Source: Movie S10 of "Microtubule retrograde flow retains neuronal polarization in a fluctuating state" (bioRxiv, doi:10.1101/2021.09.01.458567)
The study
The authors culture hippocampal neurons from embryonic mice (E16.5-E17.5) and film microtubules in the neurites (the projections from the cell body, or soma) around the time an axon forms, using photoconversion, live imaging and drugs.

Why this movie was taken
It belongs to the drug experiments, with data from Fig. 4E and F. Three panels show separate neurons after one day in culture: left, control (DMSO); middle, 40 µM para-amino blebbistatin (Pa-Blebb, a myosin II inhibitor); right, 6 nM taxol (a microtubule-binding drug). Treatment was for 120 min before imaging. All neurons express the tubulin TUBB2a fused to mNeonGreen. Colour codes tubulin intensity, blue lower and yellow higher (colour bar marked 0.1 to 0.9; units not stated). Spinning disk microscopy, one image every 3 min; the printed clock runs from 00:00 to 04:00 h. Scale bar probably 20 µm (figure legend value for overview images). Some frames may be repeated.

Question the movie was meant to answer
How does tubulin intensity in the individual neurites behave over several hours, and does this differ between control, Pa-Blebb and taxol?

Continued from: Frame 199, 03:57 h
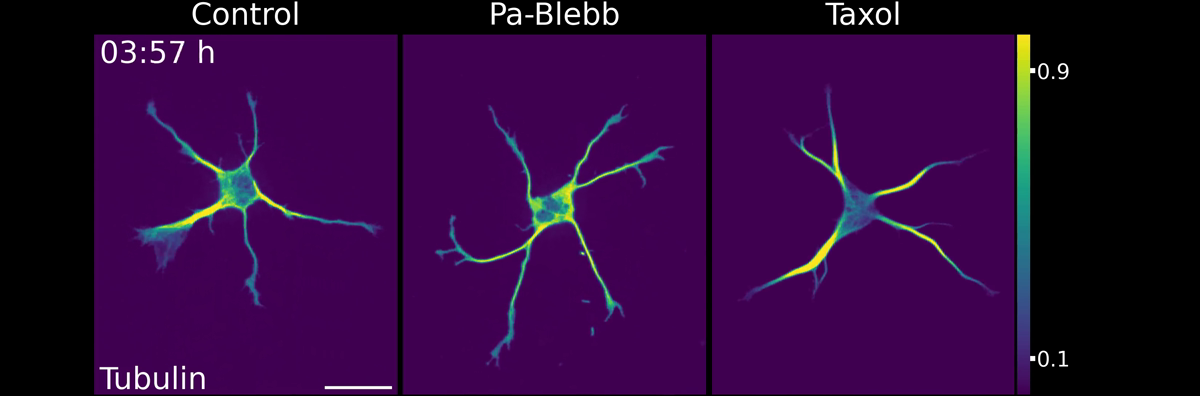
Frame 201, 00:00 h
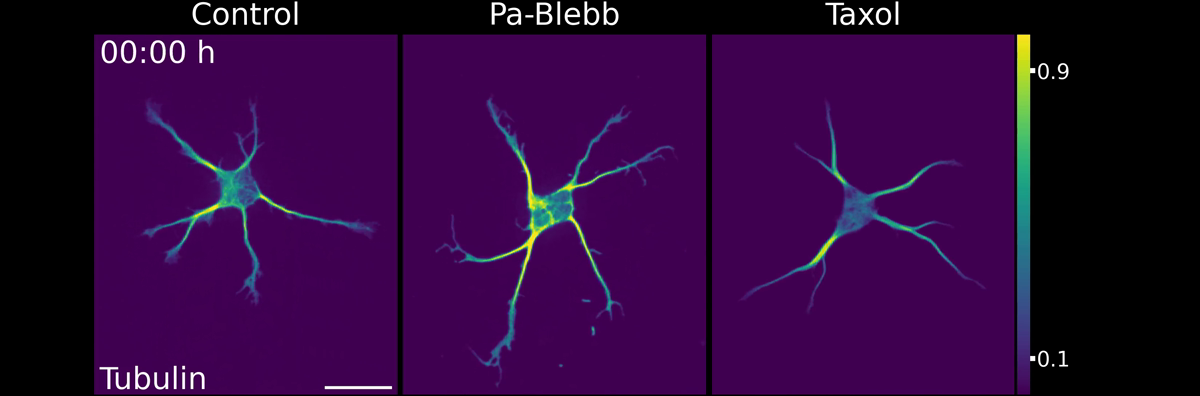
The control neuron carries its lower-left filling through to 04:00, its last real step. The stem stays rich, and the adjoining side of the soma gains tubulin too. Soma and stem therefore fill together, which fits local supply or polymerisation but not simple export from that part of the soma. The fan separates into two branches while the enriched shaft persists, so its wide form was briefer than the filling. The side branch beside the upper-right neurite spreads a growth cone without gaining a rich shaft, another sign that spreading and filling can separate.

With taxol, the upper-left hook opens and the upper right-hand tip shortens while the shafts hold steady. Under Pa-Blebb, only tips change slightly.

The return to 00:00 is another restart. Comparing the ends, the control's right-hand proximal shaft also finishes richer. With taxol the main shafts gain, but the small branch below the lower-left shaft shortens and the right-hand side branch dims. Slow reallocation toward main shafts therefore remains possible.

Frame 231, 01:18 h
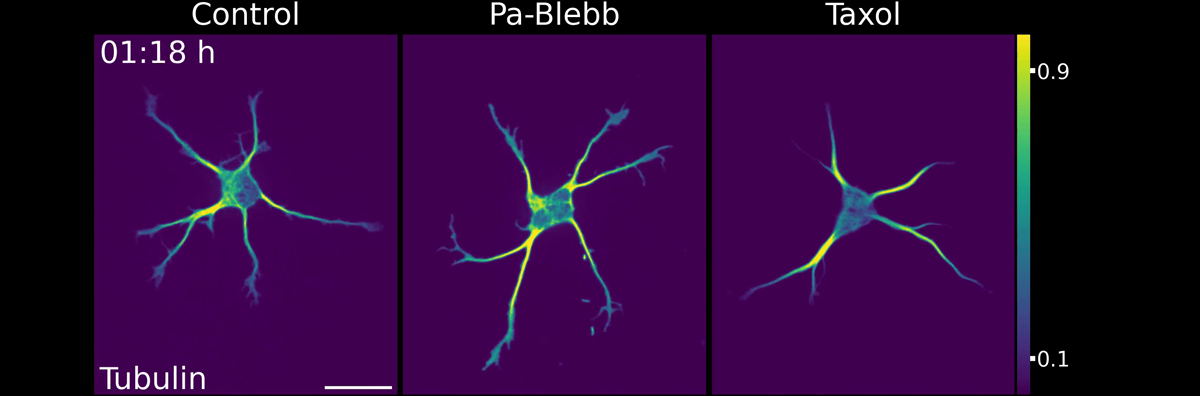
The control neuron first fills several neurites together, then empties some of them; this is a second replay, so it is not new evidence. By 00:48 the upper-left and right-hand shafts and the lower-left stem are all tubulin-rich, so the early phase looks like a shared gain, perhaps polymerisation or supply from the soma, rather than one-for-one exchange. The right-hand shaft then retreats to a short rich segment near the soma by 01:18, while the stem stays rich. Beside the stem, the small process, present from the start, fans out at 00:27, 00:48 and again around 01:12–01:15, narrowing in between without gaining a rich shaft.

Under Pa-Blebb, the long lower neurite gains tubulin far along its shaft until about 01:06–01:12 as the upper-left and lower-right ones fade. Opposite changes in different neurites strengthen the case for redistribution under the inhibitor.

With taxol, the upper and right-hand shafts fill without the lower-left losing its lead, while the upper-left branch thins.

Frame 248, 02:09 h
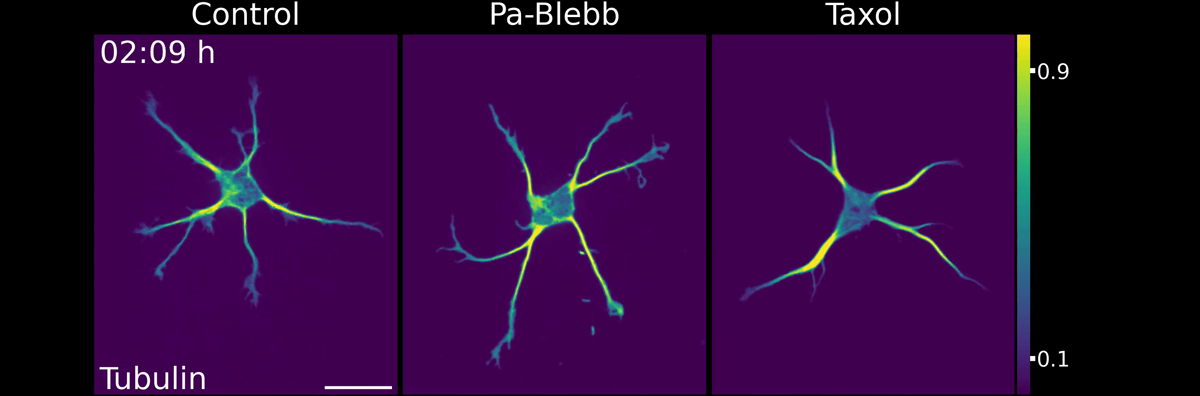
The control neuron's swellings often travel outward and come with its tubulin pulses; this is still the second replay, so it adds no independent evidence. On the right-hand neurite the 01:24 swelling moves about 8 µm in three minutes, taking the scale bar as 20 µm, and the shaft is rich at least as far as the swelling at 01:27. Another at 01:51 precedes refilling by 02:09. The upper-right neurite bears a broad protrusion beside its lower shaft at 01:18, has a spread growth cone by 01:27 and fills its shaft by 01:36–01:39. Actin waves widening the shaft and admitting microtubules could explain this, but actin is unseen. The lower soma is enriched from about 01:36 and richest at 01:54–01:57, just as the adjoining downward shaft fills, which fits local supply.

Under Pa-Blebb, the lower-right shaft fills progressively while its tip loops, compacts by 01:42, opens and recurls, so tip shape and shaft filling show no fixed order.

With taxol, the lower-left shaft becomes richer and still leads as the upper-left branch returns.

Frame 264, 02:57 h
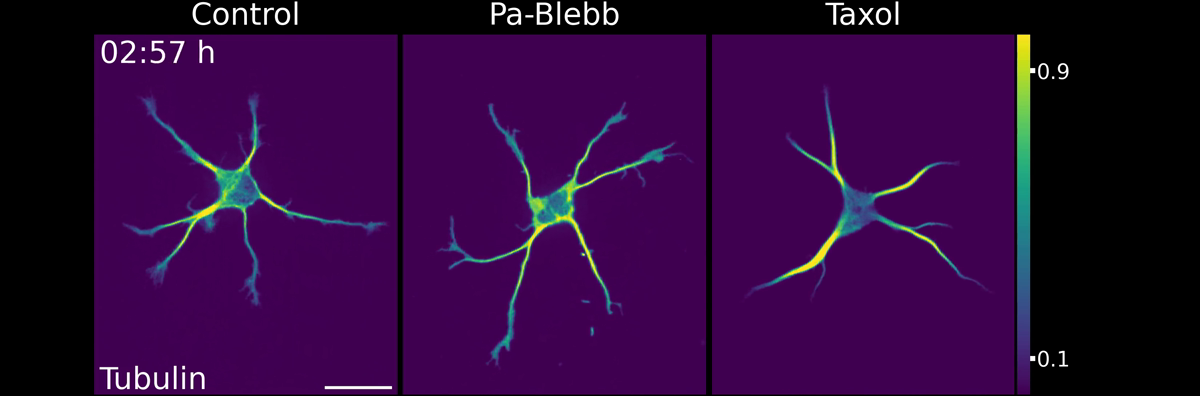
The control neuron fills and empties its neurites on overlapping schedules; this is still the second replay, so it adds only detail. The upper-left shaft, lowest at about 02:27, fills near the soma by 02:48, while the right-hand shaft is still rich, and stays rich at 02:57 as the right-hand one fades. That argues against simple one-for-one exchange. In the upper-right neurite a side protrusion accompanies filling at 02:12–02:18. A second swelling, low on the shaft at 02:54, reaches mid-shaft by 02:57 as the shaft refills. Thin protrusions at 02:42–02:48 bring no filling, so only some widening coincides with entry. Probably actin-driven widening helps microtubules enter, without setting every pulse. In the right-hand neurite the tip widens modestly again at 02:57 although its shaft is fading.

Under Pa-Blebb, the lower-right tip opens, compacts, recurls and thins while its distal shaft fades, so neither tip remodelling nor tubulin loss requires full myosin II activity.

With taxol, the upper neurite lengthens and the lower-left shaft's tubulin-rich zone reaches farther outward, consistent with stabilised polymer extending in place.

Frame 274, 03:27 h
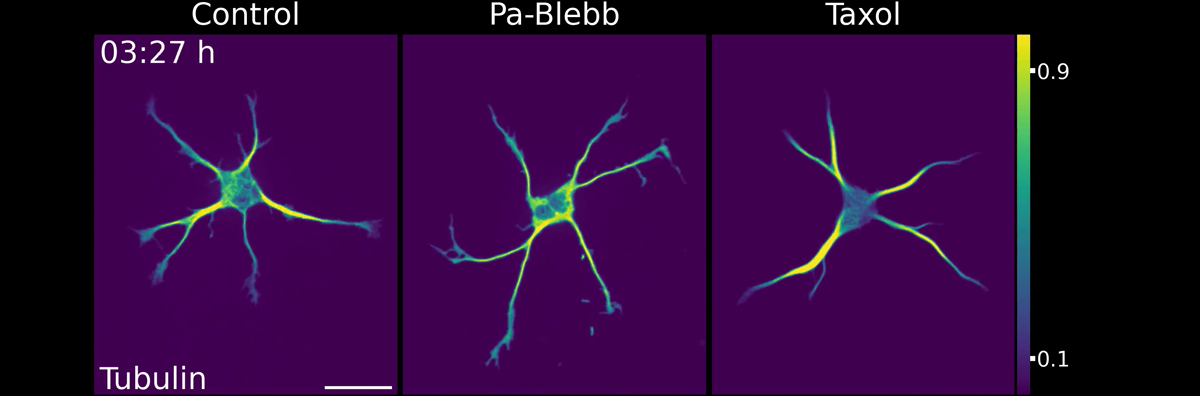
The control neuron builds up its right-hand neurite while others lose tubulin on different schedules; this is still the second replay, so only the ordering is new. The upper-right shaft peaks near 03:00–03:03 and falls by 03:12, whereas the upper-left shaft drops at 03:00, recovers by 03:12 and fades again by 03:21. Losses in these two neurites therefore do not simply mirror the right-hand gain. The right-hand shaft bears a small side protrusion at 03:06–03:12, then fills outward to 03:27 without clearly lengthening, so added tubulin need not become growth. The soma beside the lower-left stem is richest around 03:03–03:15 and then dims slightly as the right-hand shaft fills, perhaps because supply is redirected through the soma.

Under Pa-Blebb, the lower-right shaft fades gradually while the adjoining side of the soma gains tubulin, especially from 03:15. Tubulin or microtubules may be returning to the soma, though local disassembly is equally possible.

With taxol, the upper right-hand neurite extends its thin tip by 03:27 while the shaft ranking holds.

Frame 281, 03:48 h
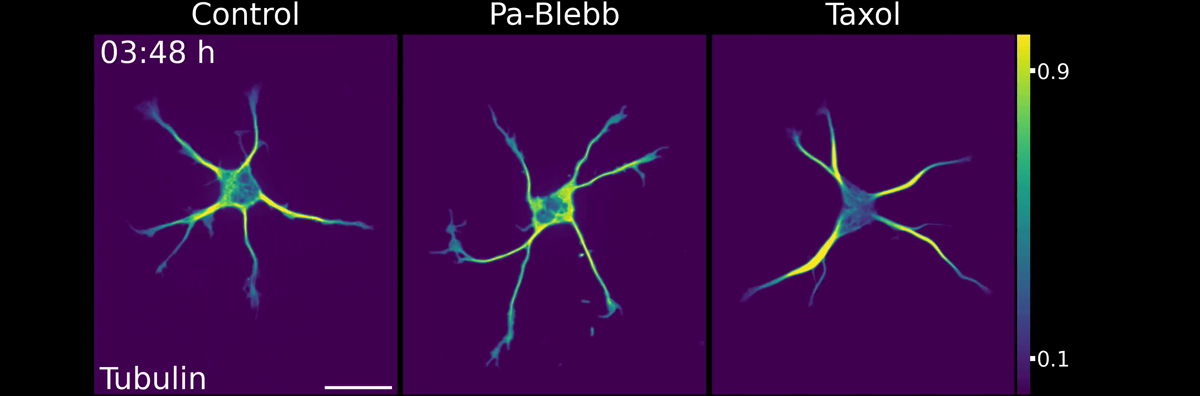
The control neuron reduces tubulin in its lower-left stem and distal right-hand shaft while filling its upper-left and downward neurites; this is still the second replay, so only the ordering is new. By 03:33 the soma's lower edge forms a tubulin-rich strip joining the stem to the downward neurite's base. The downward shaft brightens by 03:45 as the stem weakens. Microtubules or tubulin may be redirected along this edge, though local polymerisation would look similar.

Swellings again have no single outcome. The upper-left neurite keeps a small bump at a nearly fixed place, but the 03:39 swelling starts there and travels to the tip in about six minutes, as the shaft fills and the growth cone spreads. The right-hand neurite also forms side protrusions at 03:36–03:42, yet its distal shaft loses tubulin by 03:42. Widening may permit microtubule entry without ensuring it.

Under Pa-Blebb, the right-hand loop straightens and the left tip condenses with little shaft change. With taxol, the upper tip abruptly shortens or bends after 03:45, yet its shaft stays rich, suggesting that the stabilised bundle is largely unaffected by tip retraction.

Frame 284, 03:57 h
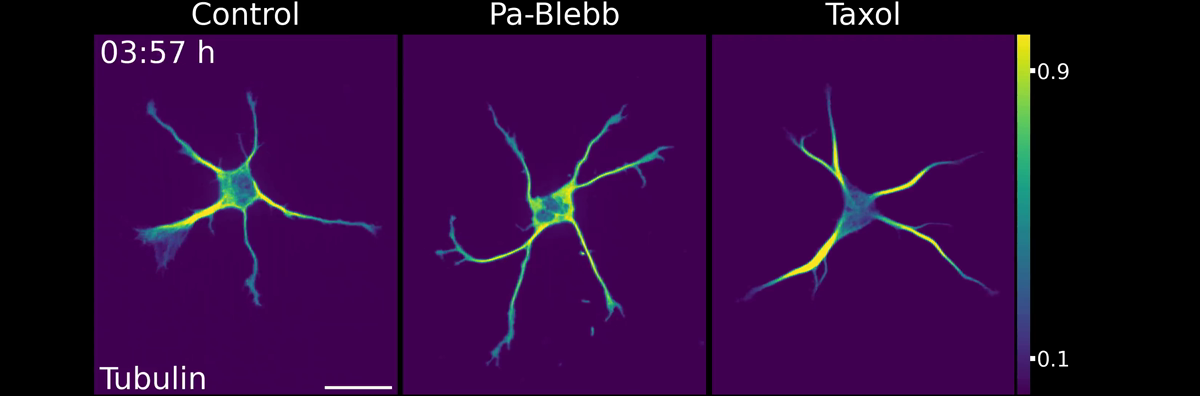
The control neuron concentrates tubulin in its lower-left neurites as several others lose it; this is still the second replay, so only the ordering is new. At 03:51 the stem and the downward shaft are both rich, although the soma edge between them has already passed its maximum. By 03:54 the downward shaft has dimmed while the stem thickens and the partner branch gains. This overlap weakens my suggestion of simple redirection along the edge. Shared filling followed by selective loss, through depolymerisation or export, fits as well.

The lower branch widens near the fork as the stem fills, then fans outward by 03:57, probably through an unseen actin wave. The upper-left side bump persists as its distal shaft dims, so widening does not guarantee retention. The right-hand shaft's rich zone retreats toward the soma while its tip advances slightly, so microtubule loss need not mean retraction.

Under Pa-Blebb, the left star-shaped tip opens into slender arms without shaft filling. With taxol, the upper tip re-extends by 03:51 beside an unchanged rich shaft.

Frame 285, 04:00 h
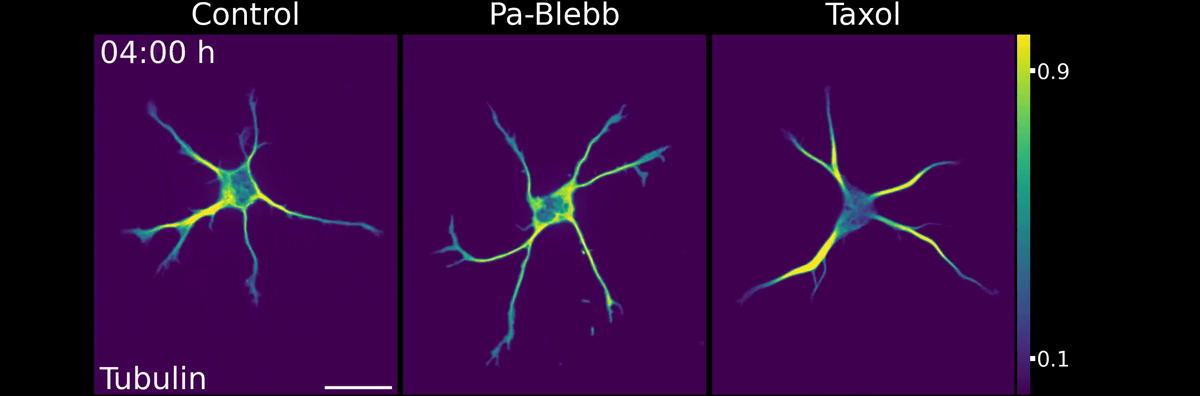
The control neuron resolves its lower-left fan into two narrow branches within three minutes, while the shared stem stays tubulin-rich up to the fork; this is the second replay's last step, so only detail is new. The faint, splayed tubulin of the fan is replaced by a brighter, compact lower shaft. Microtubules that entered the widened zone may have been bundled as it narrowed, although a thicker, narrower process would also look brighter.

The soma gains tubulin beside the stem and at the base of the right-hand neurite, and the downward shaft's base brightens slightly. Filling is therefore broader than the concentration in one stem that I described at 03:57, which favours shared supply or local polymerisation over simple exchange. The side branch near the upper-right neurite spreads a growth cone but remains tubulin-poor.

Under Pa-Blebb, only tips change slightly. With taxol, the upper-left hook opens and the upper right-hand tip shortens, yet shafts keep their tubulin.

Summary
Young neurons keep several neurites, each supported by microtubules, before one usually becomes the axon. Here the control neuron repeatedly filled and emptied its neurites of tubulin, and none kept a lasting lead. Its right-hand shaft was rich around 00:45, emptied, then refilled around 01:27, 02:09–02:48 and 03:09–03:54. Its upper-right shaft peaked near 01:39, 02:18 and 03:00, each time fading within about 10–20 minutes. Gains sometimes overlapped, so supply may be shared, but exchange was not one-for-one. Several pulses came with a swelling that travelled outward (lower-left branch at 01:54 and 02:21, upper-left at 03:39), and at 03:51–04:00 the lower-left pair filled as one branch fanned out, then narrowed.

Under Pa-Blebb, the lower-right neurite faded, refilled from about 01:24, then lost tubulin from its tip after 02:15 and from its proximal shaft after 02:54, as the nearby soma gained. The upper-left and long lower neurites lost tubulin overall; tips looped and reopened. With taxol, the main shafts gained tubulin and kept their ranking while their tips still moved. Polymerisation, loss and microtubule transport could each contribute. Later loops of the recording replayed the same cells and added no independent evidence.

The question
The movie answers partly. Control tubulin fluctuates within individual neurites over minutes to hours: the upper-right shaft is poor at 00:00, full at 02:18, poor at 02:45 and full at 03:00. Pa-Blebb does not abolish fluctuation, but its swings are slower and shallower. Taxol looks steadiest: from 00:00 to 04:00 the main shafts gain and the lower-left always leads, with no control-like emptying, though minor branches vary. Counting rises above 15% of a neurite's mean gives about 0.8, 0.5 and 0.15 peaks per neurite per hour for control, Pa-Blebb and taxol. One cell per condition and no pretreatment record prevent a firm comparison. The display saturates in the control's lower-left stem and the richest taxol shaft, which could hide small swings there, but the unsaturated taxol shafts are steady too. Total tubulin cannot show whether microtubules themselves move. In companion recordings from the same study, photoconverted tubulin patches in untreated neurites drift toward the soma, at about 0.5 µm/min if the bar is 20 µm, whereas taxol patches largely stay in place. Slower flow is therefore a plausible cause of the steadier taxol shafts, although the fastest control losses seem too quick for such flow alone.

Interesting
1. Outward-moving swellings in the control advance at roughly 2–3 µm/min, the speed of hippocampal actin waves (PMC4805541, PMC5741660), and in the lower-left branch at 02:21 the shaft doubles its tubulin behind the swelling. Yet growth-cone spreading and filling also occur separately, so widening may open space for microtubules without ensuring entry. The pattern is fairly clear, the cause uncertain. Test: image actin and EB3 together, and trigger local Rac1 with light.

2. Tubulin enrichment in the soma sometimes matches nearby neurites. Under Pa-Blebb, the soma's rich side shifts rightward as the upper-left neurite fades; in the control, the soma beside the lower-left stem brightens at 04:00. The soma may direct supply, or polymerise microtubules locally. Confidence is low to moderate. Test: photoconvert soma patches and track where the signal goes, with and without dynein inhibition.

3. With taxol, whole-cell signal rises by roughly 70% but the soma does not brighten, so the gain is in the shafts. Rising expression alone would be expected to brighten the soma too; stabilised polymer may retain tubulin in neurites. Confidence is moderate for the pattern, low for the mechanism. Test: compare photoconverted-tubulin turnover and movement, with washout and more cells.

